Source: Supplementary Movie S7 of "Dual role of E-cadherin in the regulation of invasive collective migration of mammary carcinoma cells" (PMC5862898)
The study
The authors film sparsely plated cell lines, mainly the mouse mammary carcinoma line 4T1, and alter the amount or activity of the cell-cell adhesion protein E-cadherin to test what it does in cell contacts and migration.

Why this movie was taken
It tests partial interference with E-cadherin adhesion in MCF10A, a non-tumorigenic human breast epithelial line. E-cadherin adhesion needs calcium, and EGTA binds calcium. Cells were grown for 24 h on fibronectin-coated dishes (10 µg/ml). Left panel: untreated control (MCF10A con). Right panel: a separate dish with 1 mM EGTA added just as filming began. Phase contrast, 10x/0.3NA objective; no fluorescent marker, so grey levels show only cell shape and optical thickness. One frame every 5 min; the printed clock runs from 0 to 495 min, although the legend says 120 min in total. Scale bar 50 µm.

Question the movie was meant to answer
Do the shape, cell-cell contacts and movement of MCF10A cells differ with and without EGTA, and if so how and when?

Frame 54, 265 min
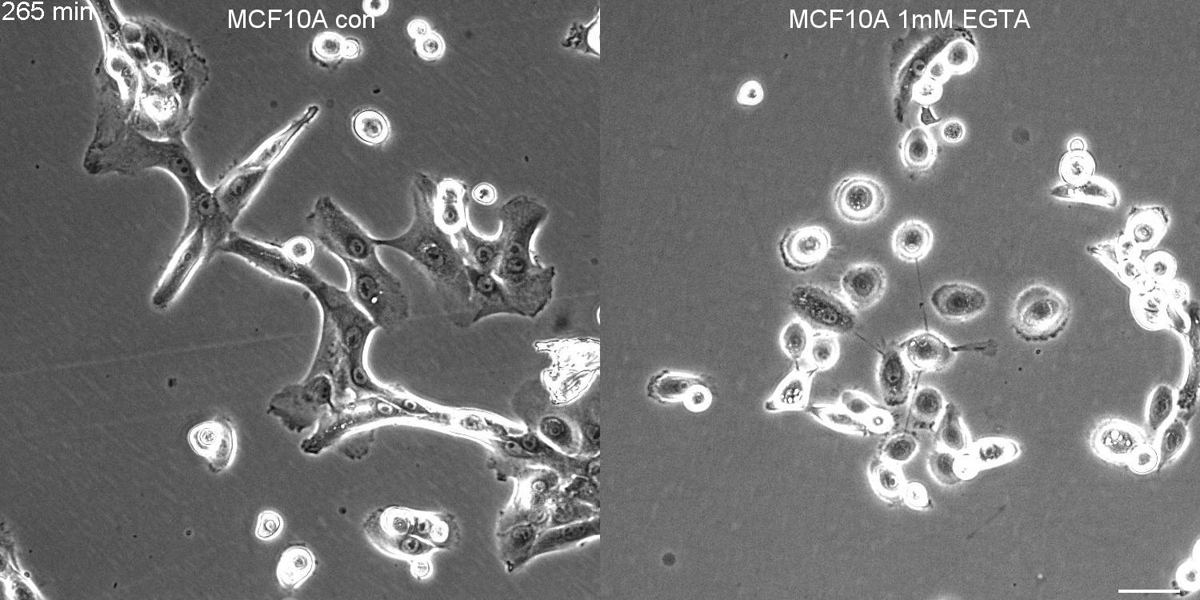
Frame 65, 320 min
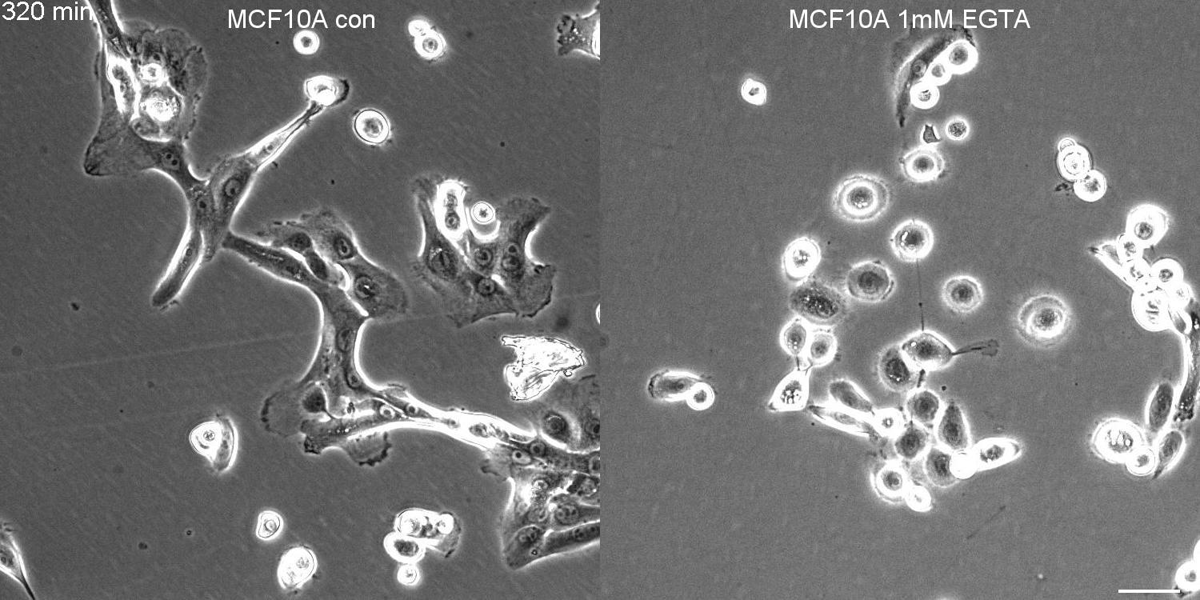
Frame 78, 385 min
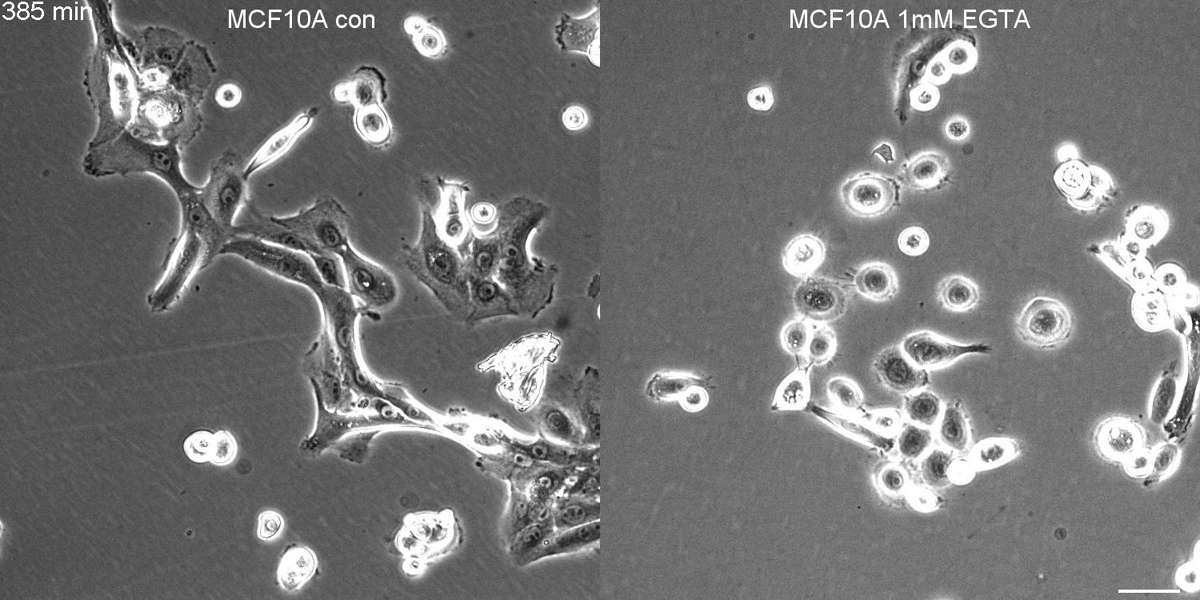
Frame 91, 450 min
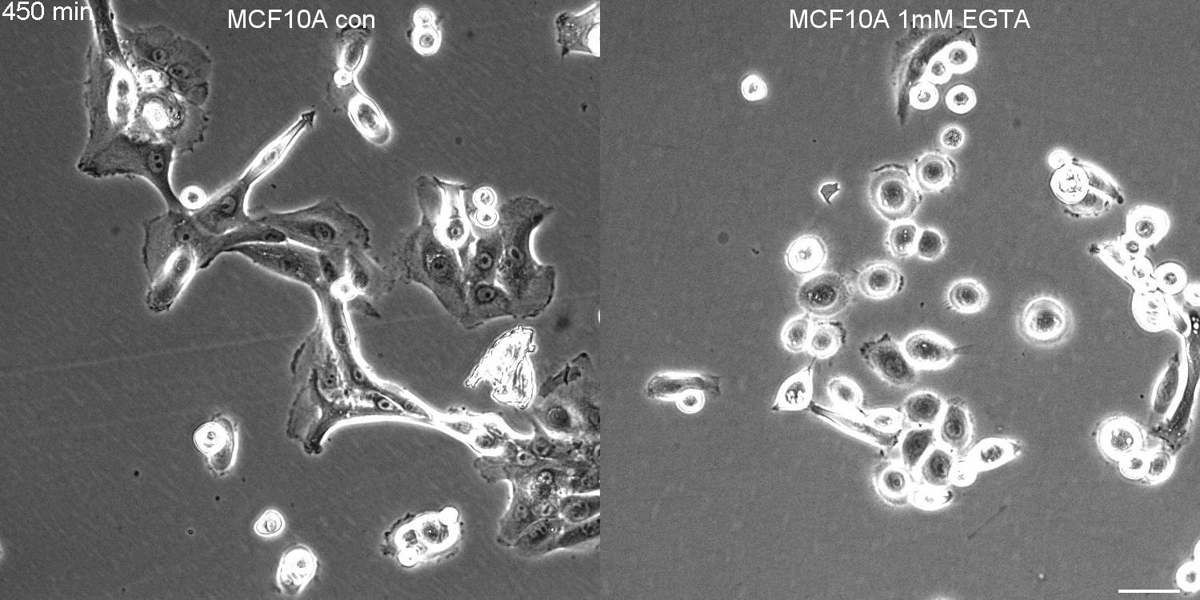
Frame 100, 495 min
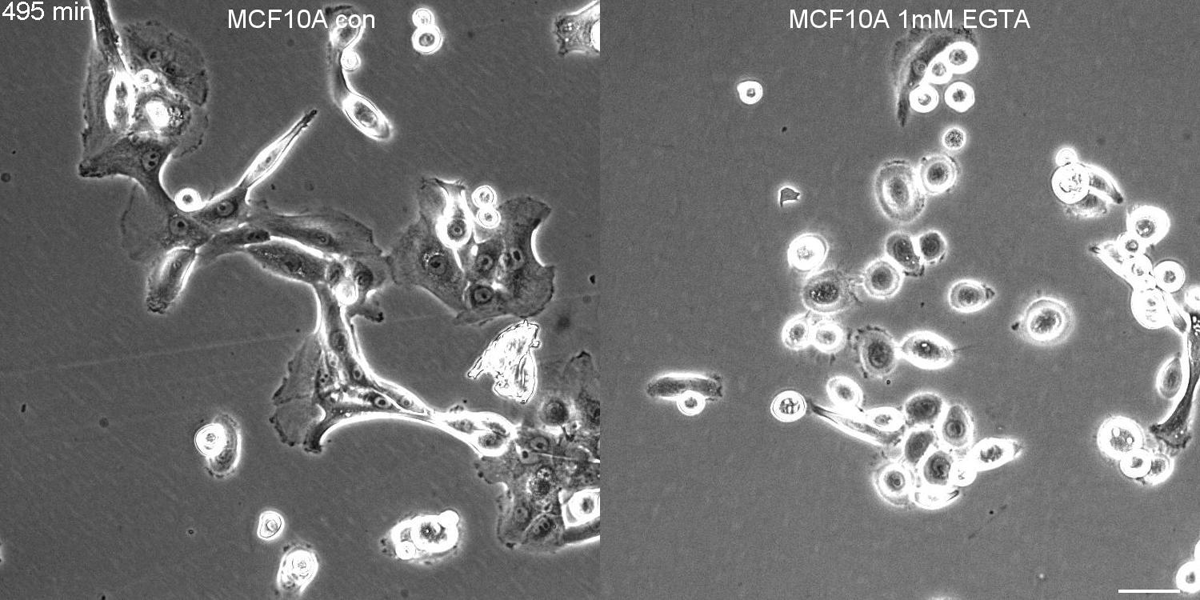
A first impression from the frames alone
The fastest mover with EGTA may be a small, possibly anucleate cell fragment. Seen: a small angular, phase-dark object with a bright rim sits near the lower end of the upper group around 365 min. It passes the upper-arc cells at about 385-420 min and keeps going the same way until 495 min. By eye against the scale bar it covers roughly 80-100 µm in about 130 min, while a nearby isolated round cell stays fixed, so this is not stage drift. No nucleus is discernible. A similar small object is present near that group from about 55 min, but its identity across the gap is uncertain. Established: anucleate fragments of some cells (keratocytes, neutrophils) can crawl. Inference: a piece of lamella shed during contact loss or retraction may crawl persistently while whole cells with EGTA mostly stall. That would place the migration block in the cell body, for example its contractility or rear adhesion, rather than in the actin front. Drifting debris or a small cell are the main alternatives. The notes do not mention it.

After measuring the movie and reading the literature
The "crawling cell fragment" is a drifting rigid flake
One small object that seems to crawl past calcium-starved breast cells keeps the same jagged outline for over seven hours while it turns and drifts, so it is most likely loose debris and not a crawling piece of cell.

Two limits come first. There is no label for nucleus or actin, and flow during the late travel was not measured, so what the object is made of and what moves it are inferred. Everything below concerns one object in one movie.

The first reader saw a small angular object travel past the upper cells in the EGTA dish and suggested a shed, crawling, anucleate piece of lamella. The travel is real: 77 µm net between frames 74 and 100, while four of six re-centred neighbours move 2-8 µm, one spread cell moves about 24 µm mainly the other way, and one track was lost.

The crawling reading fails mainly on shape. A crawling fragment must rebuild its edge; keratocyte fragments switch between disc and crescent (PMC5206284). This object is a five-sided plate with one long and two short prongs. Turned back to one orientation, it matches frame 94 at 0.85 or more in 26 of 29 clear frames, and beats its mirror image in 29 of 29. A moving lamella in the control panel reaches 0.85 in 0 of 22 frames. A stiffer lamella tip reaches it in 7 of 22, so the correlation is not proof alone, and among halos at frames 12-71 only 13 of 60 frames reach 0.80. The recurring prongs in six time-window medians carry the argument there. The plate turns both ways by a median of 20° per frame.

Its history also argues against shedding during contact loss. It is present 5 min after EGTA, beside upper cells that were still joined, and was not found at 0 min in the searched area. After passing under the title text it moves roughly 50 µm in one interval.

Moving rigid debris needs no EGTA. In Movie S6 a bent rod in the H1299 control turns and drifts about 190 px with its form kept, by eye. Angular debris in the MDCK panel of S1 also shifts, but the rigidity test failed on it. None was noticed in S5, with EGTA.

Against my reading: late travel is fairly directed (0.58) and weakly tied to the object's axis (0.44, 26 steps), and one loose round cell did not follow the same path. Slow convection and pushes from neighbours could explain this, but were not tested.

The paper's text and Figs S3 and S6 do not mention the object. It gives no support to a block located in the cell body, and trackers of this movie should exclude it.

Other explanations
Motile anucleate fragment, 0.03. For: no nucleus, phase-dark flat look, directed late travel. Against: fixed prongs, two-way rotation, no constant front, one move of about 50 µm in 5 min, early presence.
Dead stiff cell remnant moved passively, 0.03. Phase contrast cannot separate it from other debris; it would still not be crawling.
Small intact cell, 0.01. Against: no nucleus, unchanging outline.
Stage drift or splice, below 0.01: neighbours do not share the motion.

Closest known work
PMC5206284 (opened, passages) is nearest: detached keratocyte lamellipodial fragments that stay as discs or crawl as crescents. Same: small, no nucleus seen. Differs: those change shape to move, this keeps a jagged outline and turns as a plate.
PMC7500557 (opened, passages): enucleated REF52 and HT1080 cells, citing that 1D and 2D migration need no nucleus. Differs: whole cells enucleated by centrifugation.
PMC13419584 (not opened, abstract only): motile anuclear neutrophils; different origin.
Nothing is left as new.

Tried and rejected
First template off-centre, could not tell object from mirror; redone. Threshold segmentation leaked in 19 of 25 frames; areas not used. Round cells match themselves under rotation (medians 0.74-0.92), so they are a poor rigidity control; moving lamellae used instead. Neighbour templates in a check were off-centre; redone in a check. S1 debris rigidity test failed (0.46, mirror 0.45). Shared-flow test with one loose round cell was inconclusive.

